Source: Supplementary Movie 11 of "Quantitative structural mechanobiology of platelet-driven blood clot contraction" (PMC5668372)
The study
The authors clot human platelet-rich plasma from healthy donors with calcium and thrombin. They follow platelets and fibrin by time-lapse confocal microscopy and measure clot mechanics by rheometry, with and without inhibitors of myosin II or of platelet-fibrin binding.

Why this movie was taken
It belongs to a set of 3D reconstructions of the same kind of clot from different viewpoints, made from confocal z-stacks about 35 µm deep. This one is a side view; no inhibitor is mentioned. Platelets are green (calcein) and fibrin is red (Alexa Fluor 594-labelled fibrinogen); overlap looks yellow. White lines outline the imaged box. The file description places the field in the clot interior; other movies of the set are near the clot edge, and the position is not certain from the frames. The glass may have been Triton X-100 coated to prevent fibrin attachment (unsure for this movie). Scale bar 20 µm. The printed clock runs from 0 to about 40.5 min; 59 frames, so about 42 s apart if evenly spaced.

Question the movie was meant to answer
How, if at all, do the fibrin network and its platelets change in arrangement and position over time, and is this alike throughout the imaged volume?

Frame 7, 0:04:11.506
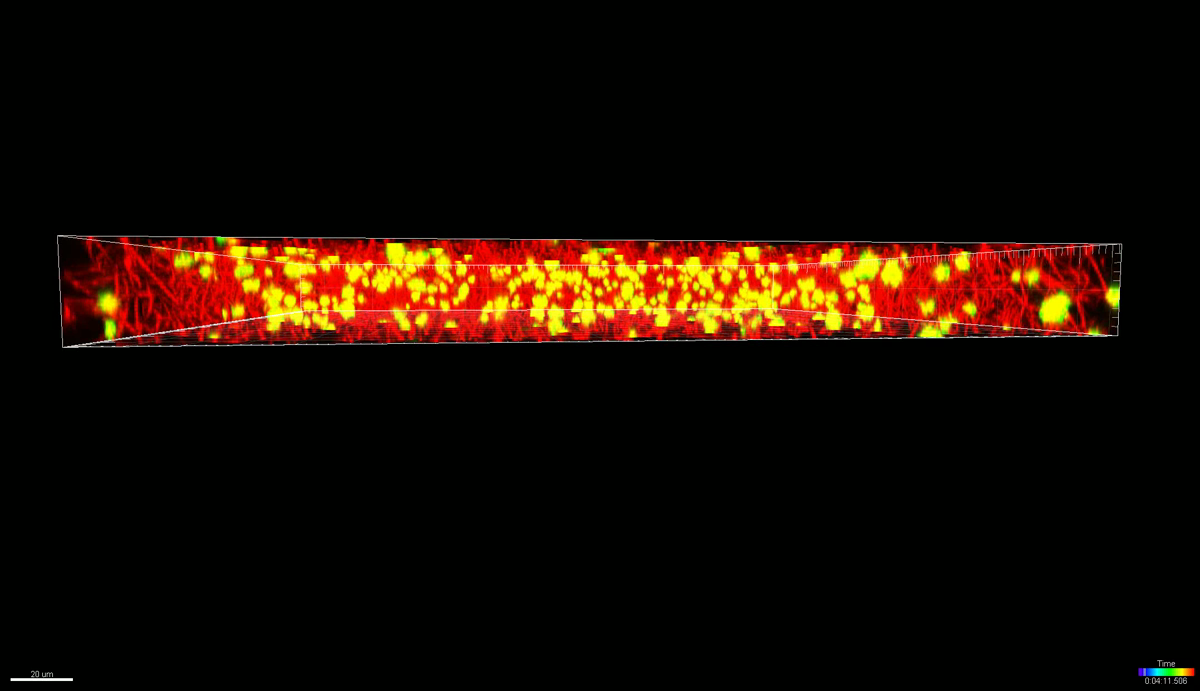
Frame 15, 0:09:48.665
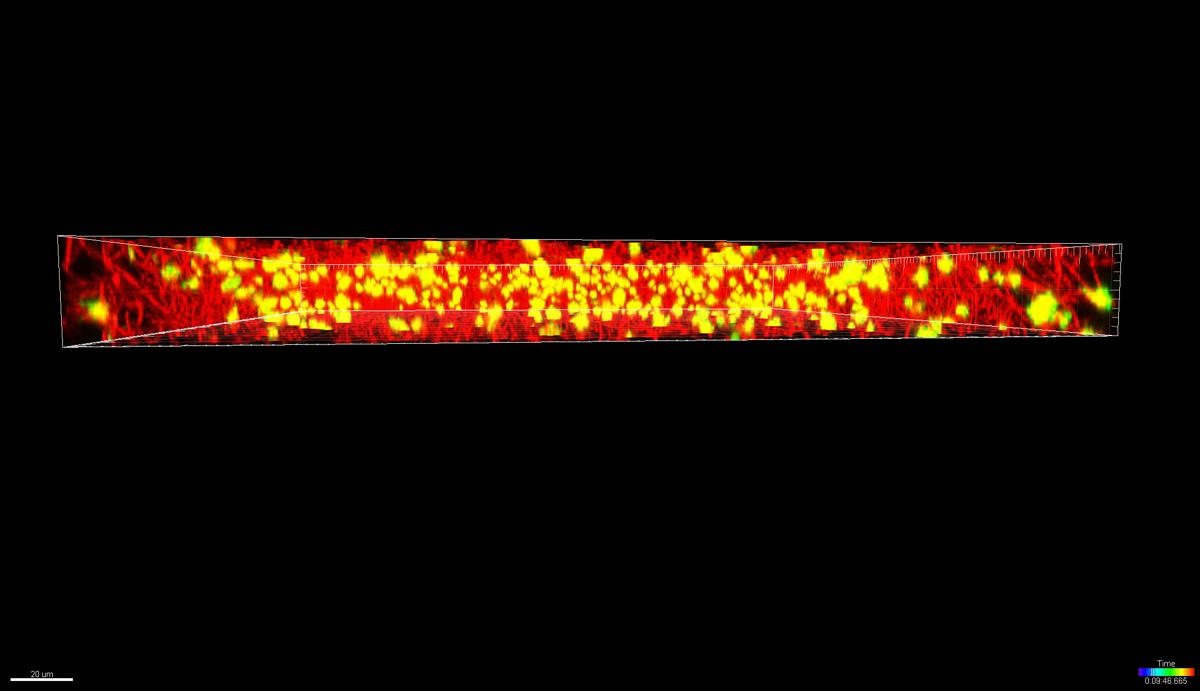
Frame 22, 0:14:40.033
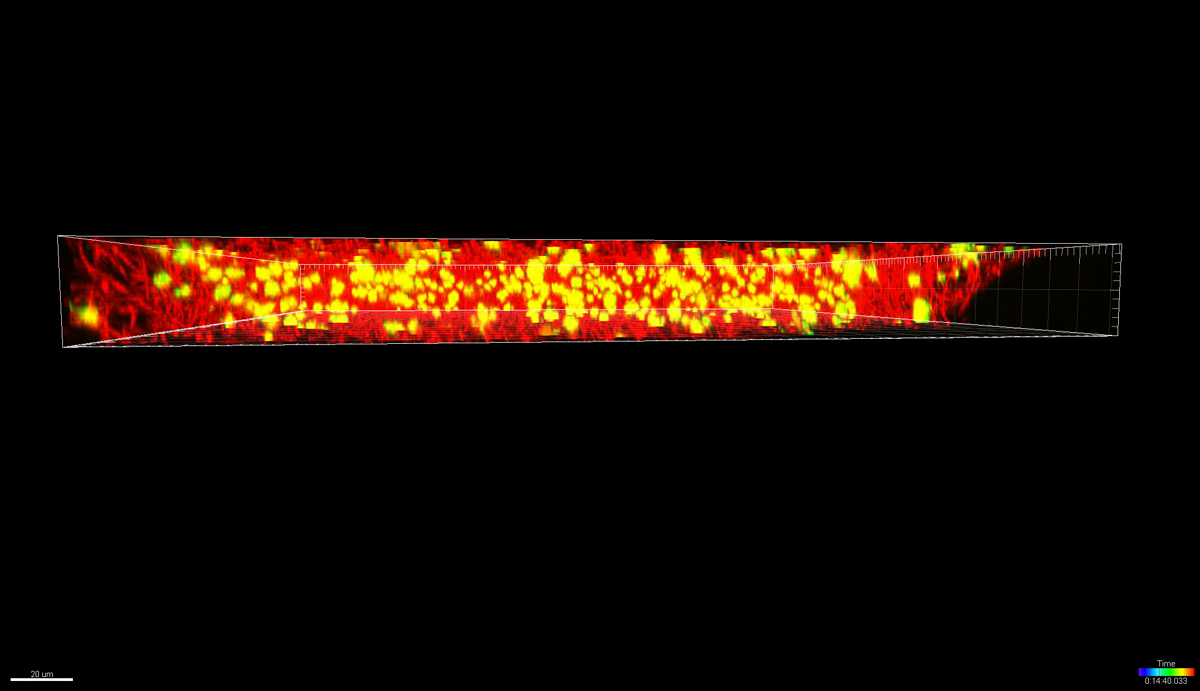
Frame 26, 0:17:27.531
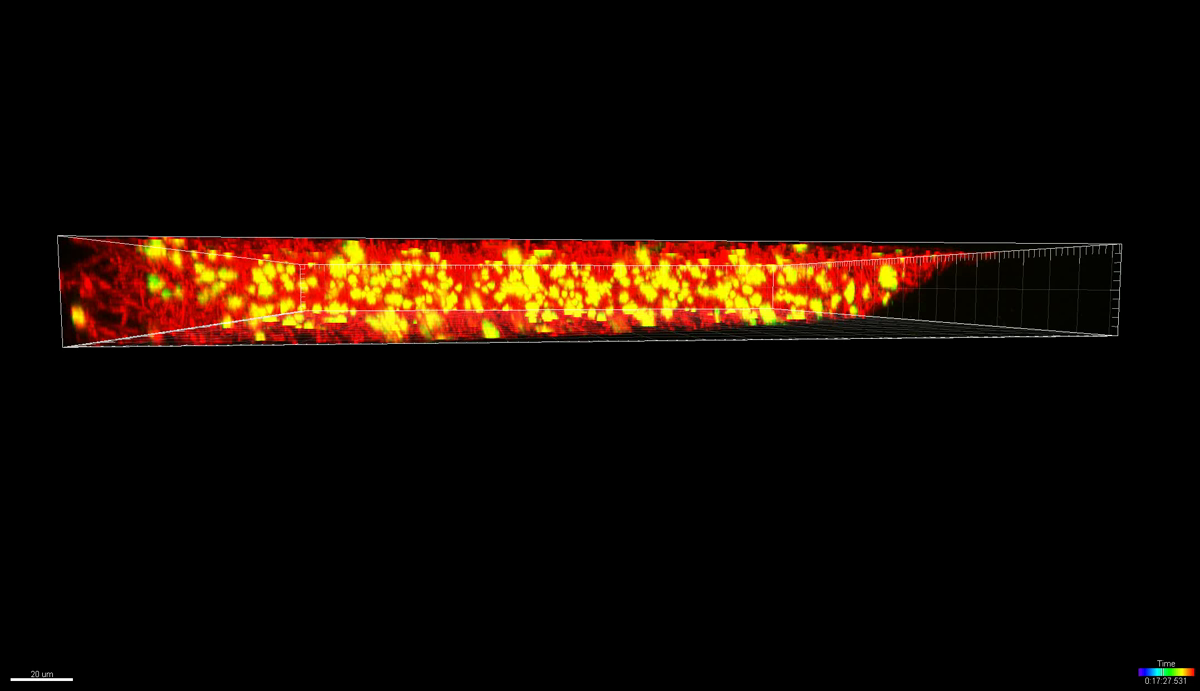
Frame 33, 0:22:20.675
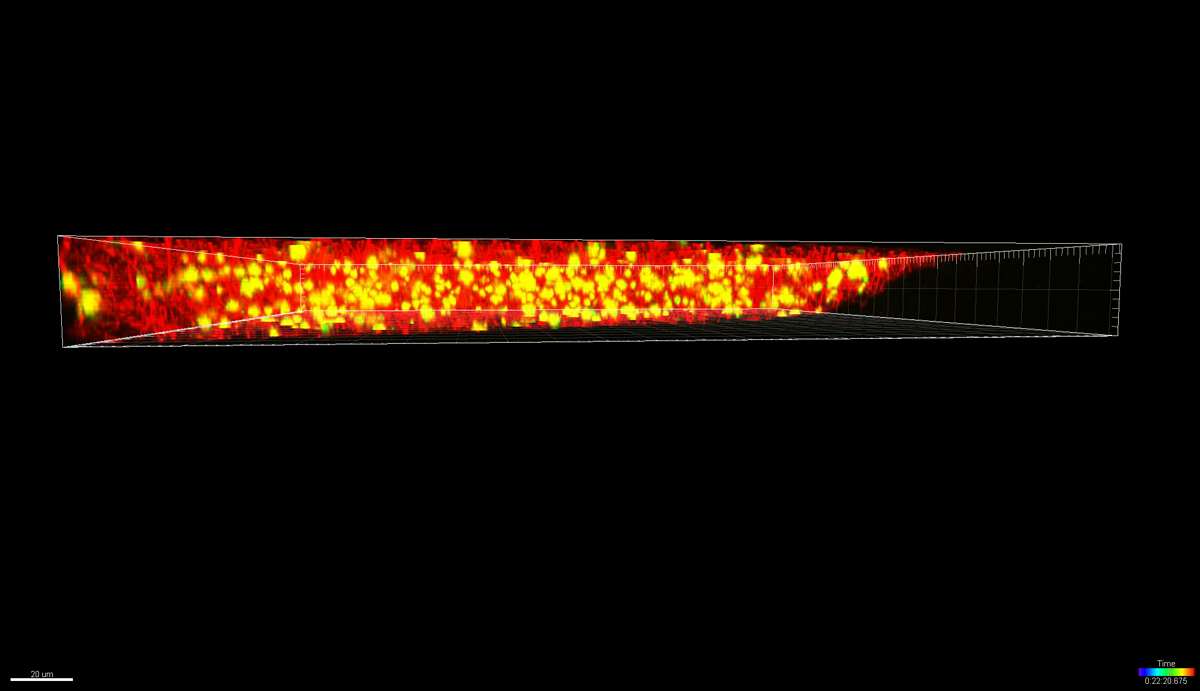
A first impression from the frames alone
Slow creep of the clot turns abruptly into fast retraction of one corner. Seen: fibrin and platelets creep slowly until about frame 17, then leave the corner together within a few frames, and retraction slows afterwards. Known: platelets load fibrin with actomyosin tension. Inference: tension builds until an attachment or fibre set fails, so boundary failure rather than a change in platelet activity sets the fast phase. A smooth contraction front would not be expected to switch pace this sharply. The field is described as clot interior, so a new free edge there is unexpected.

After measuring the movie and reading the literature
Clot edge speeds up gradually, then empties corner
In one contracting clot, material near one corner creeps for about 9 minutes, speeds up over the next 3 to 4 minutes and leaves the view while most of the interior keeps creeping, an event the source paper already plots as the clot edge passing through.

What cannot be tested comes first: no movie here shows an edge on adhesive glass or with an inhibitor, and none has a wider field or faster frames. The cause of the fast phase therefore stays open.

What is seen is a real, local speeding-up. Near the corner, displacement rises from 1.3 px/frame at frame 10 to 4.1 at frame 15 and 9.3 at frame 17; the corner visibly empties at frames 19-22. In the rectified companion view of the same recording, speed at least doubles in 9 of 9 blocks within 90 um of the corner, 5 of 10 at 90-120 um, and 3 of 62 beyond. Four of four windows elsewhere in the side view keep creeping and the drawn box is fixed, so it is no stage jump.

What is not confirmed is the abrupt switch. In 3 of 3 near-corner windows a step fits worse than a gradual rise; exponential and ramp cannot be told apart. The only other independent recording, Movie 7, behaves alike: 5 of 5 windows accelerate slowly for some 8 frames before the field empties within two frames. So the claim covers 2 of 2 recordings, not clots in general. A gradual run-up speaks against sudden failure of an attachment as the trigger, although progressive peeling could also look like this.

The fast phase reaches places farther inside later, up to about 110 um in Movie 10. The side view suggests farther spread, but Movie 10 does not show it; this conflict is unresolved.

The source paper already has the event. Fig. 6a shows this corner emptying at the clot edge on Triton-coated glass, and Fig. 6d plots the speed burst and attributes it to the edge passing. The surprise about a free edge came from the file label 'clot interior'. Figs 4 and 5 show smooth averages without a burst. The burst in Fig. 6d comes several minutes later than in the movie, unexplained.

My best account is edge-first contraction (about 0.65), as in a free actomyosin gel (PMC6018151). Attachment failure or peeling keeps about 0.25: the undercut wedge and the final loss in Movie 7 fit it, and released collagen matrices contract fast (PMC6650198), but the glass was treated against attachment and no rupture is visible. Too few floor tracks (3) exist to say whether the floor lagged. A constant-speed edge gliding in is counted against because the material itself accelerates.

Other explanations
1. Failure of an attachment or peeling of a tension-loaded clot (the reader's idea), about 0.25. For: accelerating run-up, wedge with bare floor, loss of the whole Movie 7 field within two frames. Against: glass treated to stop fibrin attachment, no step at onset, no broken fibre or recoil seen, acceleration begins about 3-5 min before emptying, which box face is glass is unknown. The depth test (does floor lag top?) was run but is undecided: 3 floor tracks near the corner.
2. Existing edge merely drifting in at constant speed, about 0.05: counted against by 3 of 3 windows whose material accelerates.
3. Local rise in platelet contractility, about 0.04: untested. A global rise is contradicted by 59 of 62 blocks beyond 120 um.
4. Stage jump, dropped frames or rendering, about 0.01: excluded by fixed lines and steady windows. Z-scan smear (Movie 7 frame 21) affects fast frames only.

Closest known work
Nearest: PMC5668372 (source, opened): same event plotted and attributed to the edge. Left as new: only that onset is a gradual acceleration over several minutes, in 2 of 2 recordings.
PMC6018151 (passages opened): free actomyosin gel contracts from boundary inward, edge velocity rises about linearly then decays; different material.
PMC6650198 (passages opened): anchored fibroblast-collagen matrices contract fast, then slowly, when released by hand; same release principle, different cells.
PMC10449797 (passages opened): Triton-coated plasma clots and model, faster radial velocity at edge; no abrupt release found.
PMC7998474 (passages opened): platelet- and fibrin-rich layer on free clot surface. PMC6702460 (passages opened): collagen gel assay, not close.

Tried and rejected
Checks used a wrong, empty crop. A check tracks jump between platelets in fast frames; its peaks and its wide onset spread are not relied on. A check compared exponential only with a step on integer pixels; a check with sub-pixel values shows a ramp fits nearly as well in 1 of 3 windows and within about twofold in the other 2, so the doubling time is dropped. 'More than tenfold' is dropped (correlation 0.60 or lower at the fastest frames; threefold in Movie 10). 'Fast phase crosses the whole field' is narrowed because Movie 10 does not show it beyond about 120 um. The 0.350 um/s value in a check is a mismatch.

